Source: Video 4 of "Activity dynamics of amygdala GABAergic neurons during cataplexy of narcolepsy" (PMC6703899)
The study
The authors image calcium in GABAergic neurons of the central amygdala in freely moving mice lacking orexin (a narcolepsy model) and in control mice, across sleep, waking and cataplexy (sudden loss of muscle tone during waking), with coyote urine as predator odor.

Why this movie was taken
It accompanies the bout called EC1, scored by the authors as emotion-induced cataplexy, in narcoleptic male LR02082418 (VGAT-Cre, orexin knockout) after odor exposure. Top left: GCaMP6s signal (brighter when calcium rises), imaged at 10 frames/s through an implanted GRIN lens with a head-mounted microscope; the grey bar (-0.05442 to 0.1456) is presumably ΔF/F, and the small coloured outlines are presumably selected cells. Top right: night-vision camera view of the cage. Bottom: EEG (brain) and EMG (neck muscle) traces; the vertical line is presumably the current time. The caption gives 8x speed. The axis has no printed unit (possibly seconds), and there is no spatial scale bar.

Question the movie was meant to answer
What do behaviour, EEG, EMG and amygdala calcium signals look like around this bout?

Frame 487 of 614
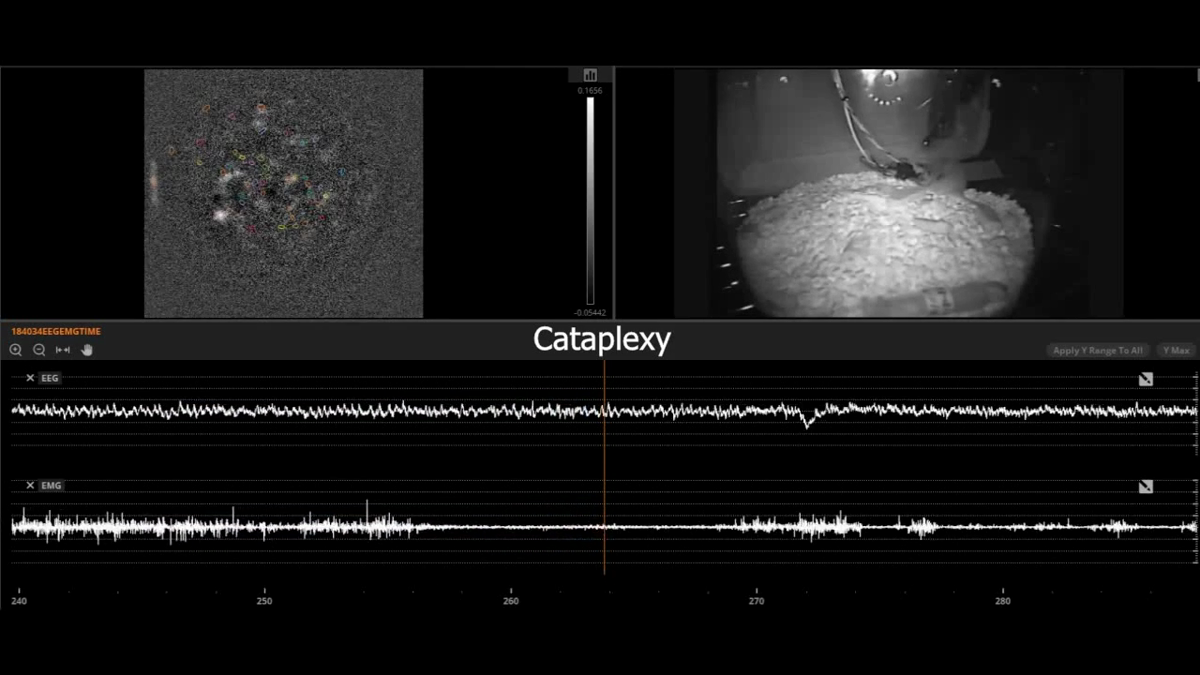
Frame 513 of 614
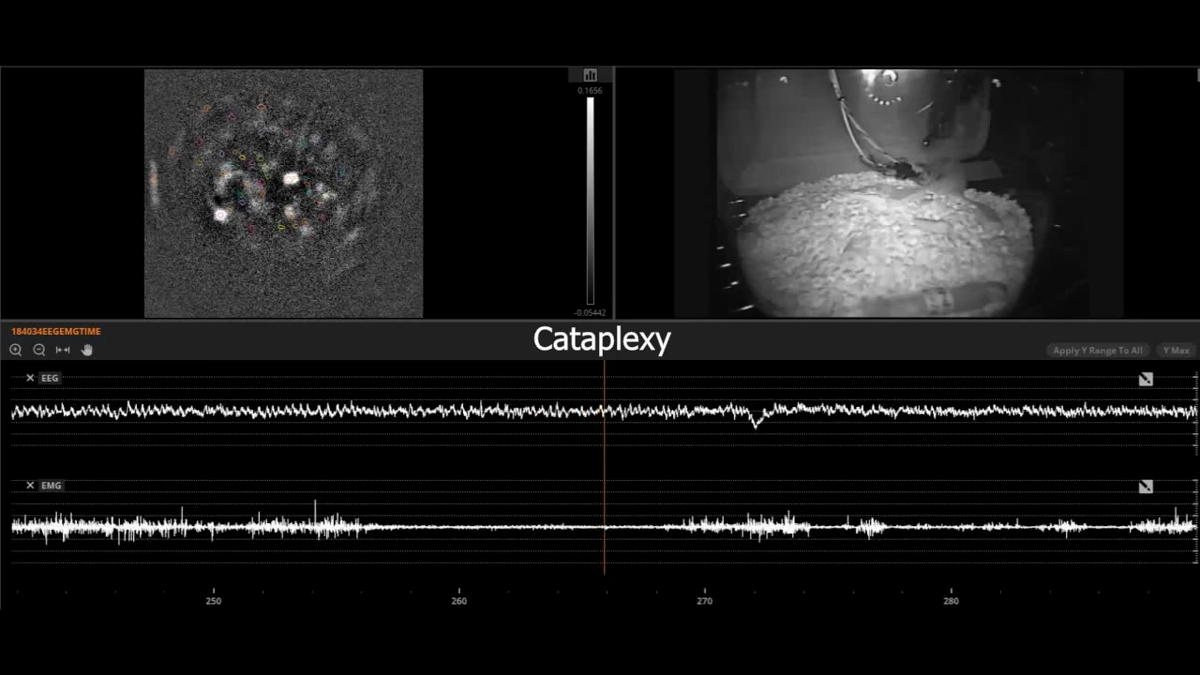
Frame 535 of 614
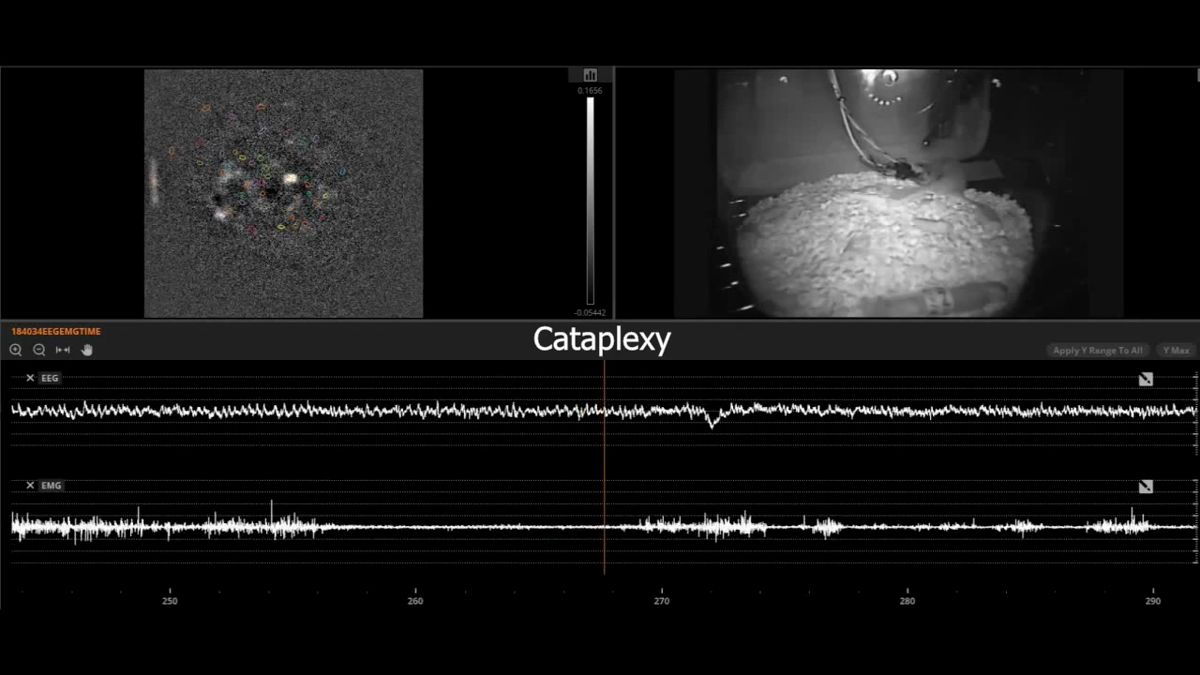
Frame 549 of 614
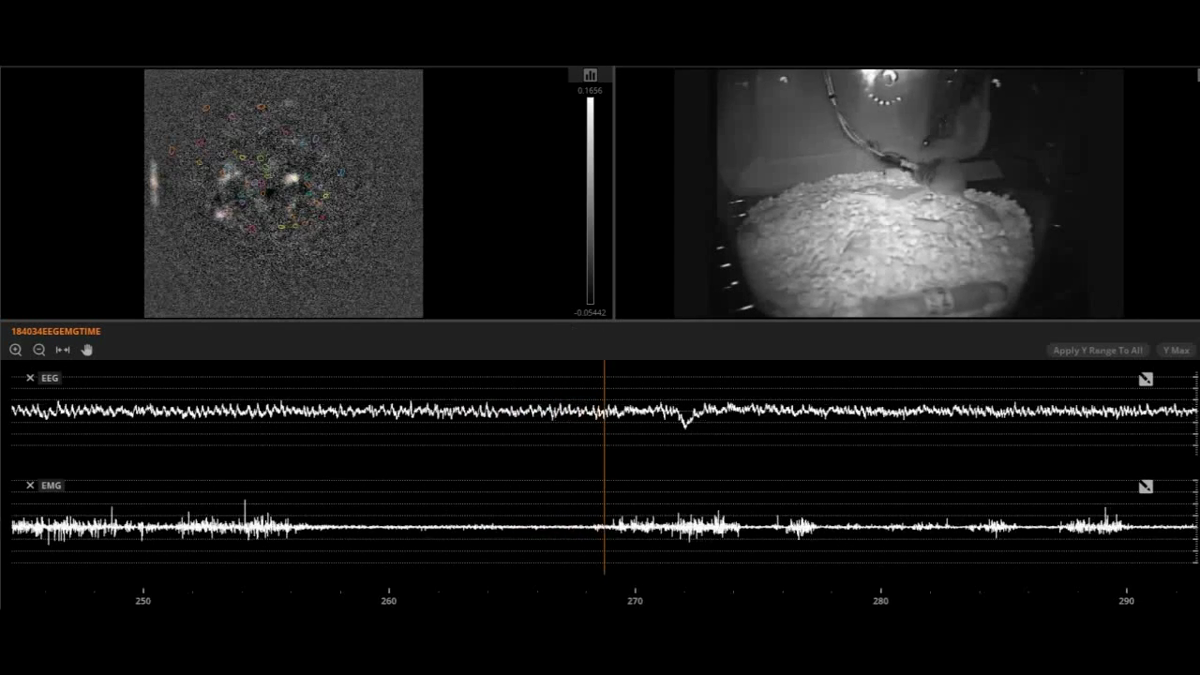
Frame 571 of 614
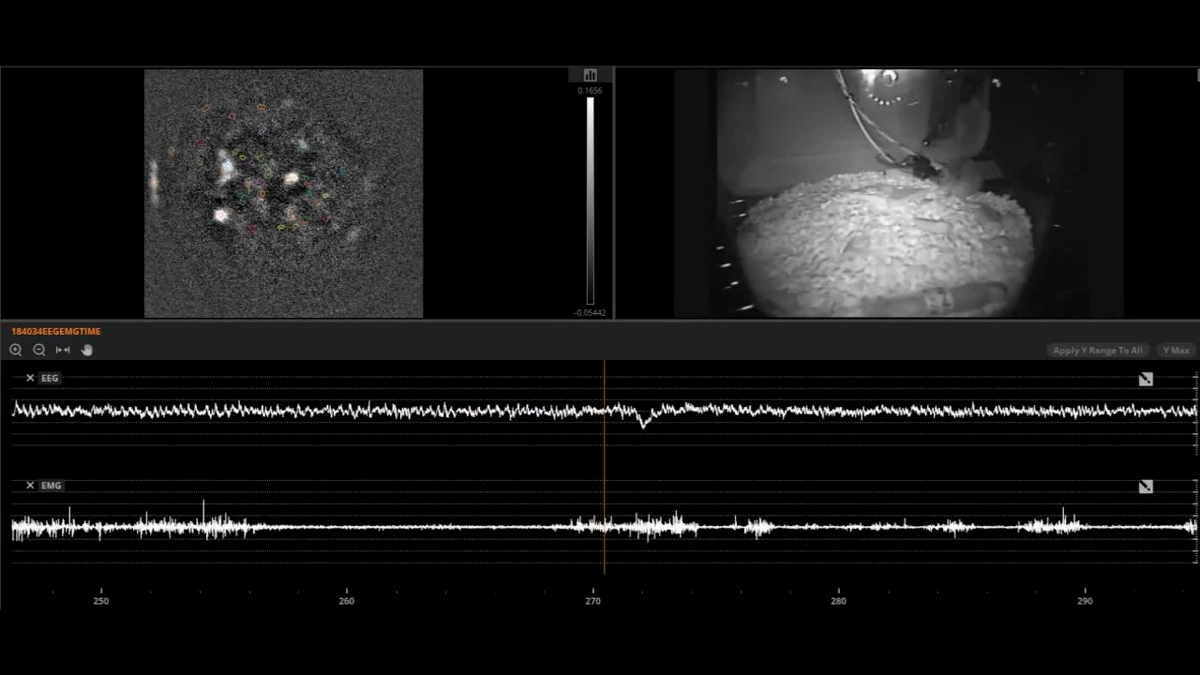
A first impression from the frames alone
Several neurons reactivate in the middle of atonia, starting before the small head shift. Frames: after a near-quiet image (455-473), the lower-edge neuron brightens by frame 487. The central neuron and a cell below it are bright by 508-513. The signal then largely falls by 535, while neck EMG is still flat. The only motor signs are a tiny EMG ripple and one small step of the cable and microscope. Arcs around the field in 508-513 show that displacement inflates the apparent breadth, but the lower-edge cell is up before the step and the compact signals outlast the arcs. Inference: this could be a brief covert arousal or failed exit from cataplexy, a twitch-related event, or renewed support for atonia. Two phases of amygdala activity within one bout are not predicted by a simple onset-trigger model.

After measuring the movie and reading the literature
Amygdala cells brighten again midway through one cataplexy
About seven seconds into one twelve-second collapse of muscle tone, amygdala cells that had gone nearly quiet brighten together while the mouse is still limp; this is very probably real activity, but the paper already plots it, and its cause cannot be told from one event.

What cannot be tested comes first: the movie gives one event, in one bout of one mouse, sampled about every 0.8 s. Raw traces, axial motion and causal tests are out of reach, so cause and function are open.

What is seen. Neck tone falls to baseline at about 256.5 on the movie's axis and stays low until about 268. Residual waking activity decays over several seconds, to 384 bright pixels at frame 477. One lower-edge cell then jumps from 74 to 166 grey levels at 487, with a top cell. One image later the central cell, the cell below and others follow. Of 8 hand-placed cell-like regions, 6 have risen by 497 and 7 by 507. Bright area reaches 2951 pixels, the largest of 55 images, then falls to 834 by 527 while the EMG is still flat. The central cell stays raised.

Is it movement? The microscope steps about half a pixel between 489 and 493, alongside a faint EMG ripple, so motion coincides with the event. Two bright cells also show centroid changes of 1.1-1.4 pixels, in different directions and within their waking spread. On the other side, the changes are cell-shaped, staggered and slowly decaying, and when the microscope moves several pixels from 537 the images at 537 and 547 do not brighten (759 and 737 pixels). That control is one episode, and brightening does follow from 557 as tone returns. Neural activity is likely, about 0.85, not proven. The first cell leads the step by one image at most.

The paper already plots it. In Fig 4D, bout EC2 lasts about 12 s and several cells peak together near 142 s, with arrows. The Fig 5B inset from the same mouse falls by 5 s and peaks near 8.5 s, with one trace rising early. The two flat EMG periods and EEG dip match EC1, EC2 and the dip in Fig 4D, so the movie very probably shows EC2 despite its caption. Group averages also dip and rise late, though the number of bouts driving this is unknown.

Does it repeat? EC1 in Fig 4D shows no such gap and burst, so 1 of 2 plotted bouts. Video 3, a spontaneous bout, has a smaller early rise (479 to 1106 pixels) dominated by one cell, then quiet: 0 of 1.

What is left. The text speaks of continued intense activity and does not name a second phase. Whether this burst drives the reported hypersynchrony was not computed. Covert arousal, twitch and renewed atonia support cannot be separated. Papers on MCH and orexin neurons report low or falling activity in cataplexy and do not decide it. Score low.

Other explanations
Origin: motion or focus as main cause, about 0.14 (evidence for and against under best explanation). Arcs may be elongated GRIN-edge cells or neuropil, as the cell map suggests, or a focus change; not separated. Display artefact about 0.01: held images coarsen timing but do not create the rise.
If neural, its meaning (not separable here, rough weights):
1. Twitch-linked or brief aborted arousal, about 0.45. For: EMG ripple and head step at 263.3-264. Against: tone returns only about 4 s later; no obvious EEG change by eye, spectrum not measured.
2. Renewed support for atonia or spontaneous network burst, about 0.35. For: atonia continues. Against: no causal test, one event.
3. Start of exit, about 0.2. For: group averages rise again at 60-90% of the bout. Against: here activity falls again before tone returns.

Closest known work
PMC6703899 (source, opened) is the nearest: same mouse and almost certainly the same event, plotted in Fig 4D/F and probably Fig 5B. Left as new: only the wording 'second phase after a quiet gap' and its coincidence with a sub-pixel head step and EMG ripple, in one event.
PMC7196720 (opened, passages): MCH neurons, same lab and method; signal low during cataplexy, no cataplexy-ON cells.
PMC8896372 (opened, passages): putative orexin neurons rise just before onset and fall during the bout.
PMC10230954 (review, opened, passages): cites this study and canine amygdala units; no within-bout second phase in the passages read.
PMC6777978 (correction; listing only): its opening concerns authorship.

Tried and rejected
Frame numbers as fine timing: rejected, images are held about 10 frames. 'Clearly before movement': not resolvable. Motion as main cause: unlikely but not excluded (one control episode, axial motion unmeasured). Arcs as proof of displacement: not accepted, not excluded. An apparent EMG spike at 265.5 in a check is at the cursor line and was discounted. Repeat in Video 3: only a smaller, early rise dominated by one cell. Not done: full-rate traces, all-cell extraction, EEG spectrum, correlations with and without the burst.

